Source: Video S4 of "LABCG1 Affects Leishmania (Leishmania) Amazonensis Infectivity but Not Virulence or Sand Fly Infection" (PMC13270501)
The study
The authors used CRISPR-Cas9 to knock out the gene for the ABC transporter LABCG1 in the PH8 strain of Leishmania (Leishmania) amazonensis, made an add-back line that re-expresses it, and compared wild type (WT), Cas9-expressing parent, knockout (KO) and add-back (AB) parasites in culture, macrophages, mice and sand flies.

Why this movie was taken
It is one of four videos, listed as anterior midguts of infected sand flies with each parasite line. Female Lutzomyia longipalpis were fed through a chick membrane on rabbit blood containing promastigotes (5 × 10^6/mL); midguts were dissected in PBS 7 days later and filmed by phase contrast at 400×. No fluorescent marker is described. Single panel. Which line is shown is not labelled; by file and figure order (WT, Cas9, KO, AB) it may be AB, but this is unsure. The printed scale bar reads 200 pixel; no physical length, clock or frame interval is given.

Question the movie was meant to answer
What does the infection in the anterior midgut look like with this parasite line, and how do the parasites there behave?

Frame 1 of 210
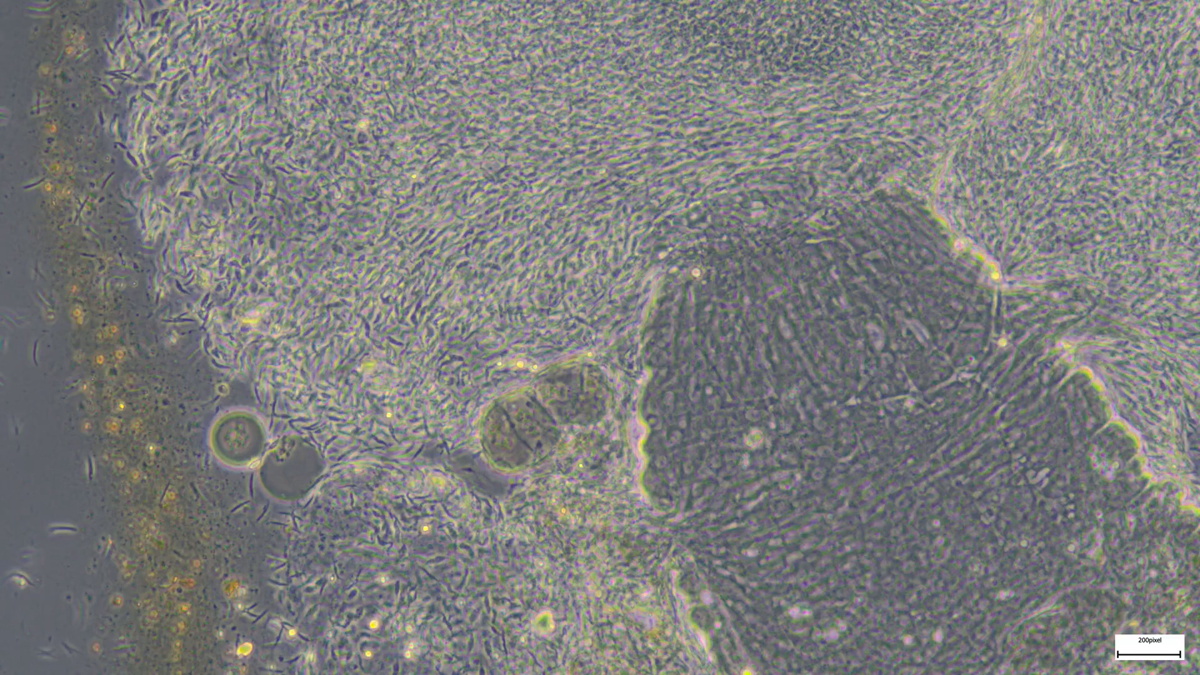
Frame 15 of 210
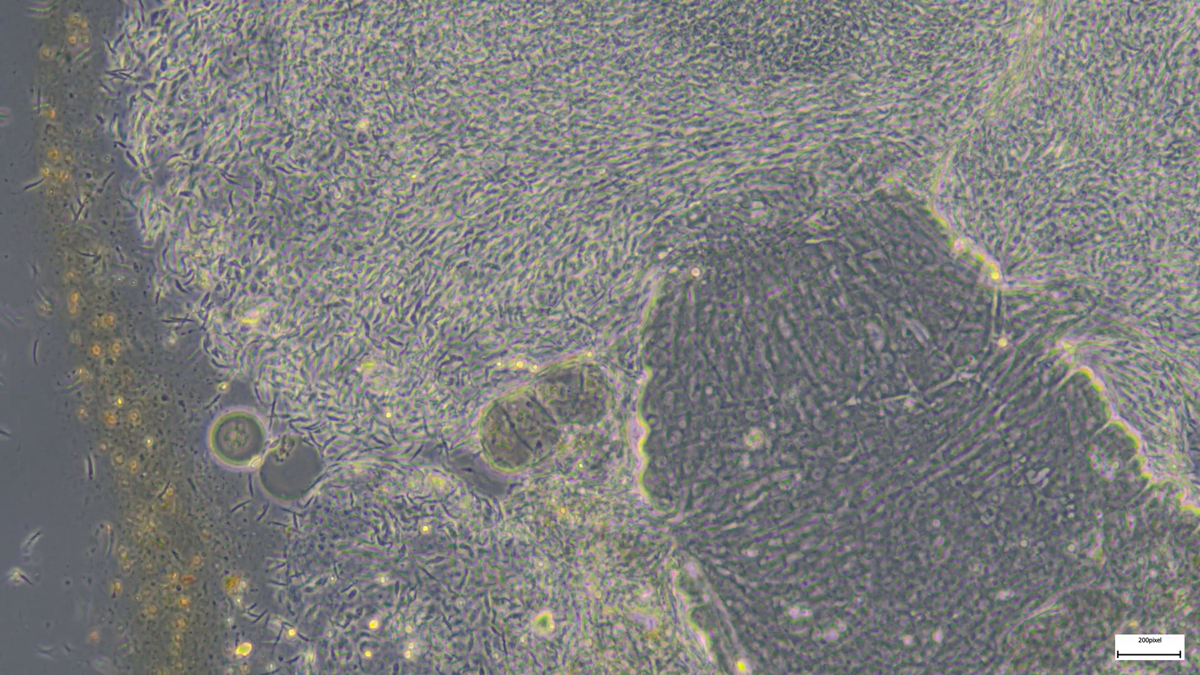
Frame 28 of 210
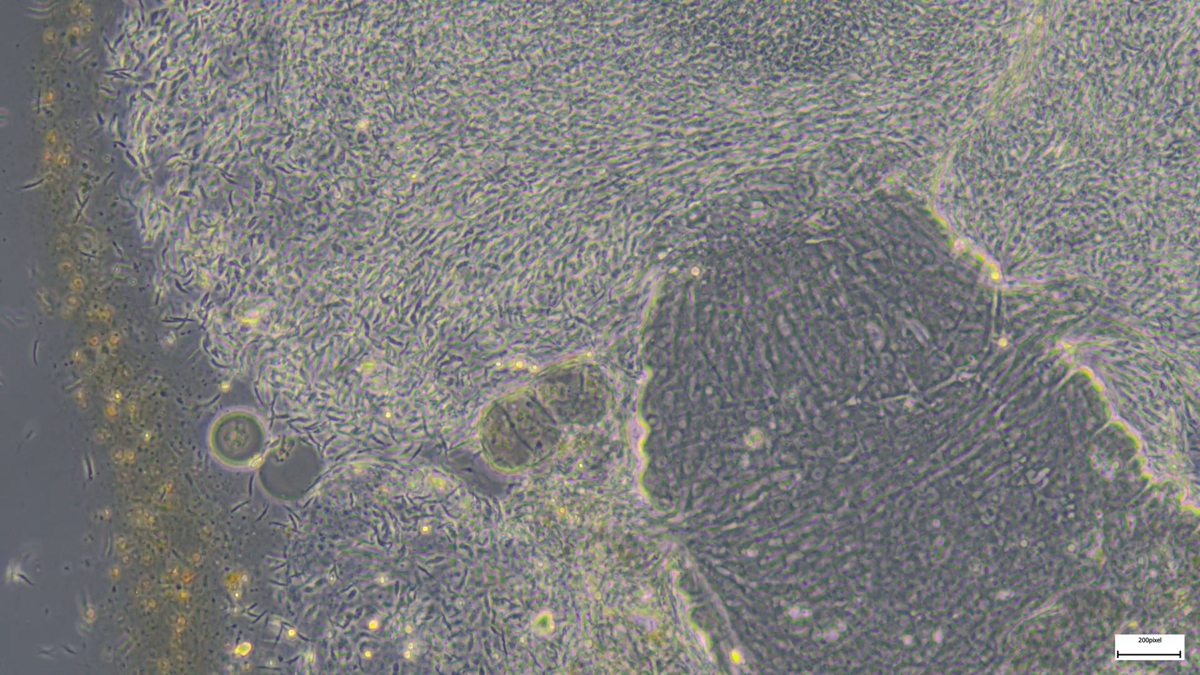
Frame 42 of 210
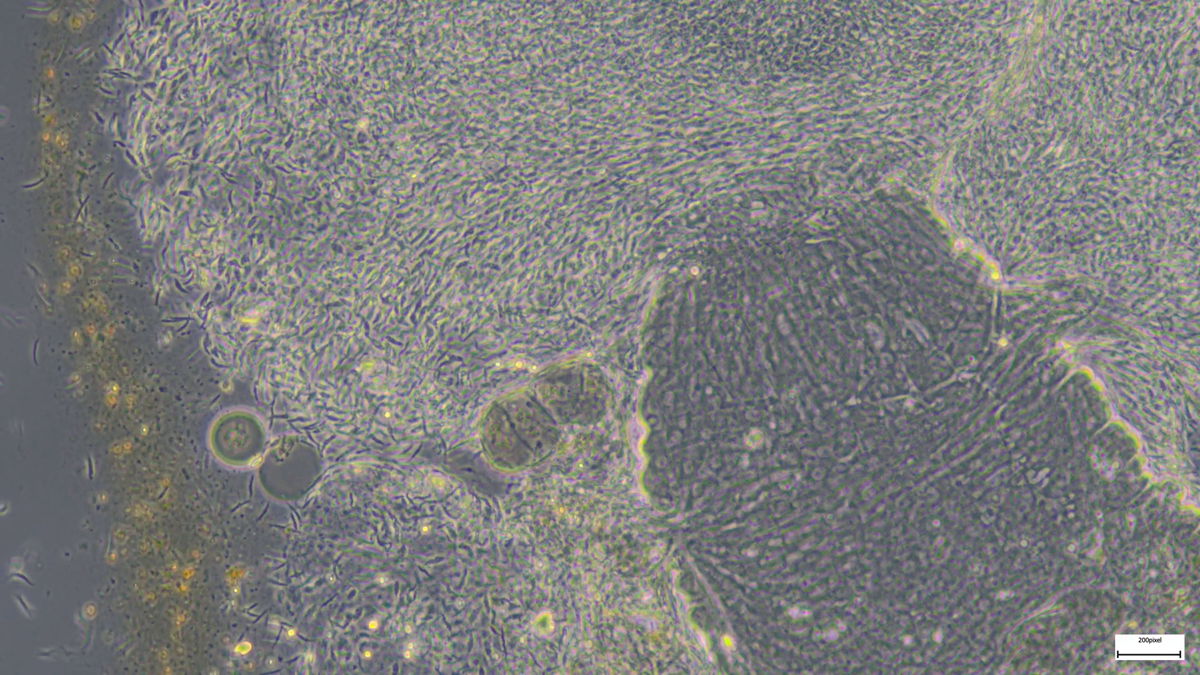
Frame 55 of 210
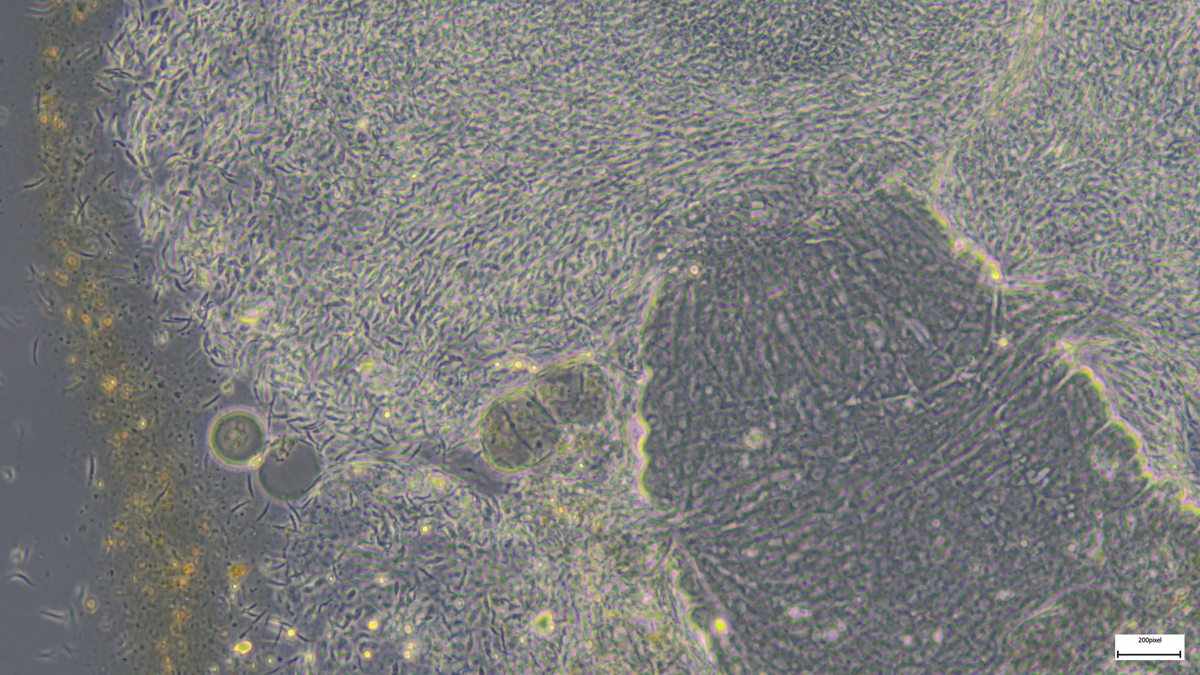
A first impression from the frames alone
The circling swimmer's orbit stays nearly in place while debris is carried past it. Seen in frames: the promastigote closes a loop at about frame 103 and nearly another by 210, always turning anticlockwise as displayed. During one loop the ring-shaped particle at the band edge drifts about two body lengths. The orbit shifts only a fraction of a body length in the first loop and about one in the second, partly sideways to the drift. A cell swimming in a circle in the same moving fluid should be carried by the full drift. Inference: the cell probably swims in the slow layer next to glass, which would also favour flat circling through hydrodynamic interaction with the surface. This favours a surface effect over a bent body alone. A different depth or some active compensation remains possible.

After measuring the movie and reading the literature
Circling parasite lags behind drifting debris
One Leishmania cell swims in near-closed circles and is carried along only about a tenth to a quarter as fast as most specks drifting over the same spot, perhaps because it swims in slower fluid next to the glass; its body is bent towards the middle of its circle, which may be what makes it turn.

Depth and physical scale were not recorded and cannot be recovered from this file, so the place of the cell relative to the glass is inferred throughout.

The observation holds for the one fully visible circling cell in moving fluid. It makes 1.94 anticlockwise turns in 210 frames at about 2.8 px/frame, radius 45-50 px. Per turn its orbit moves about 10 px early and up to about 30 px late, partly sideways. Most specks crossing the same orbit travel about 1.1 px/frame, some 110 px or four body lengths per turn. The ring particle used by the first reader is a slower one.

The slow-layer idea is supported but not shown. Fast, slow and fixed objects share one image position, as expected for different depths seen in projection. The swimmer is also its own gauge: 3.12 px/frame with the drift, 2.66 against, giving a felt flow of 0.29 px/frame, 95% range 0.13-0.53. A cell that actively held station should not show this. Against: only 4% of moving tracks are that slow, the fast specks are also fairly sharp, and in the movie listed as KO two orbits shift 13-24 px per turn over specks that do not move. A small orbit shift can therefore be ordinary wander.

The further claim, that surface effects are favoured over a bent body, is not supported. All 3 circling cells measured are bent towards their orbit centre, in 92-95% of usable frames; the one near-straight swimmer is not. Body against path curvature is 0.020 and 0.021 /px in this movie, 0.013 and 0.025, and 0.048 and 0.055 in the other. The measure returned known bends in synthetic bodies. The match is imperfect, as the second cell turns twice as tightly as its bend, so bend may not be the whole cause. The two KO-movie cells turn clockwise, opposite to this one; as the glass face is unknown this does not exclude a wall effect. In-plane shear is about ten times too weak.

The source paper uses the videos only to show dense live infections, and Figure 6 has whole guts and counts. The nearest known paper already links Leishmania body curvature to circular paths, and both hands of turning are known. Simulations of straight bodies find no stable wall swimming and leave bent bodies open. What remains new is a small per-cell comparison and one lagging orbit: a new case of a known kind.

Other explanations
(a) Wall hydrodynamics sets the turning, as in rotating-flagella bacteria: about 20%. One face should give one sense; 1 cell is anticlockwise and 2 clockwise, but these are different preparations and the face is unknown, so it is not excluded. Within S3 both circlers share one sense, which is compatible with it. Leishmania beats are described as planar.
(b) In-plane shear turns the cell: below 5%. At most about 0.5 px/frame across 50 px gives 0.005 rad/frame against 0.06 measured (inference).
(c) Active compensation or rheotaxis: about 5%. The cell is faster with the flow than against it, as under passive transport.
(d) Ordinary orbit wander offsets a real full flow: about 15%. S3 orbits shift 13-24 px per turn over fixed specks; cancelling about 110 px on two turns would need a large steady bias, and the hodograph speaks against it.
(e) Image artefact: rejected; fixed cells stay fixed and the recurring frame-difference jumps look like compression refreshes.

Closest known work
Nearest: PMC5308837 (opened, passages read): L. mexicana swims on curving tracks; body curvature bends the path, and low torsion gives futile circular paths. Same mechanism. Left as new here: direct per-cell comparison of body and path curvature in 3 circling cells and 1 near-straight cell of L. amazonensis from the fly gut, and the lag of 1 orbit behind drifting specks.
PMC6333917 (opened, passages read): an idealised straight model promastigote shows no stable boundary swimming; real body bends left for future work.
PMC6333290 (opened, passages read): model promastigotes in wall shear tumble or go downstream; no in-plane circling in the passages read.
PMC8238501 (opened, passages read): 3D helical or run-and-tumble tracks of both hands, ascribed to shape asymmetry.
PMC6615630 (opened, passages read): curving wild-type paths and mutants lacking directionality.
PMC4438609 (abstract only): E. coli circles at surfaces.

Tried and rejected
First tracker jumped to a fixed cell near frame 25 and was dropped. Checks failed or came out blank (memory error; two scripts run together; bad filter setting). My first body-bend measure gave inward sign in only 73% of frames and 45% in the first 30; those frames pass a fixed cell, and with a path-independent fit that excludes it the figures are 92% and 14 of 14. An earlier claim that path curvature equals body curvature plus 0.01 /px is withdrawn: the gaps are 0.002, 0.012, 0.007 and about 0.015. The ring particle alone was rejected as flow gauge. Some tracks listed as static near x 15-30 are parts of fixed cells. Fixed S3 specks may be stuck to glass, so they do not prove still fluid.

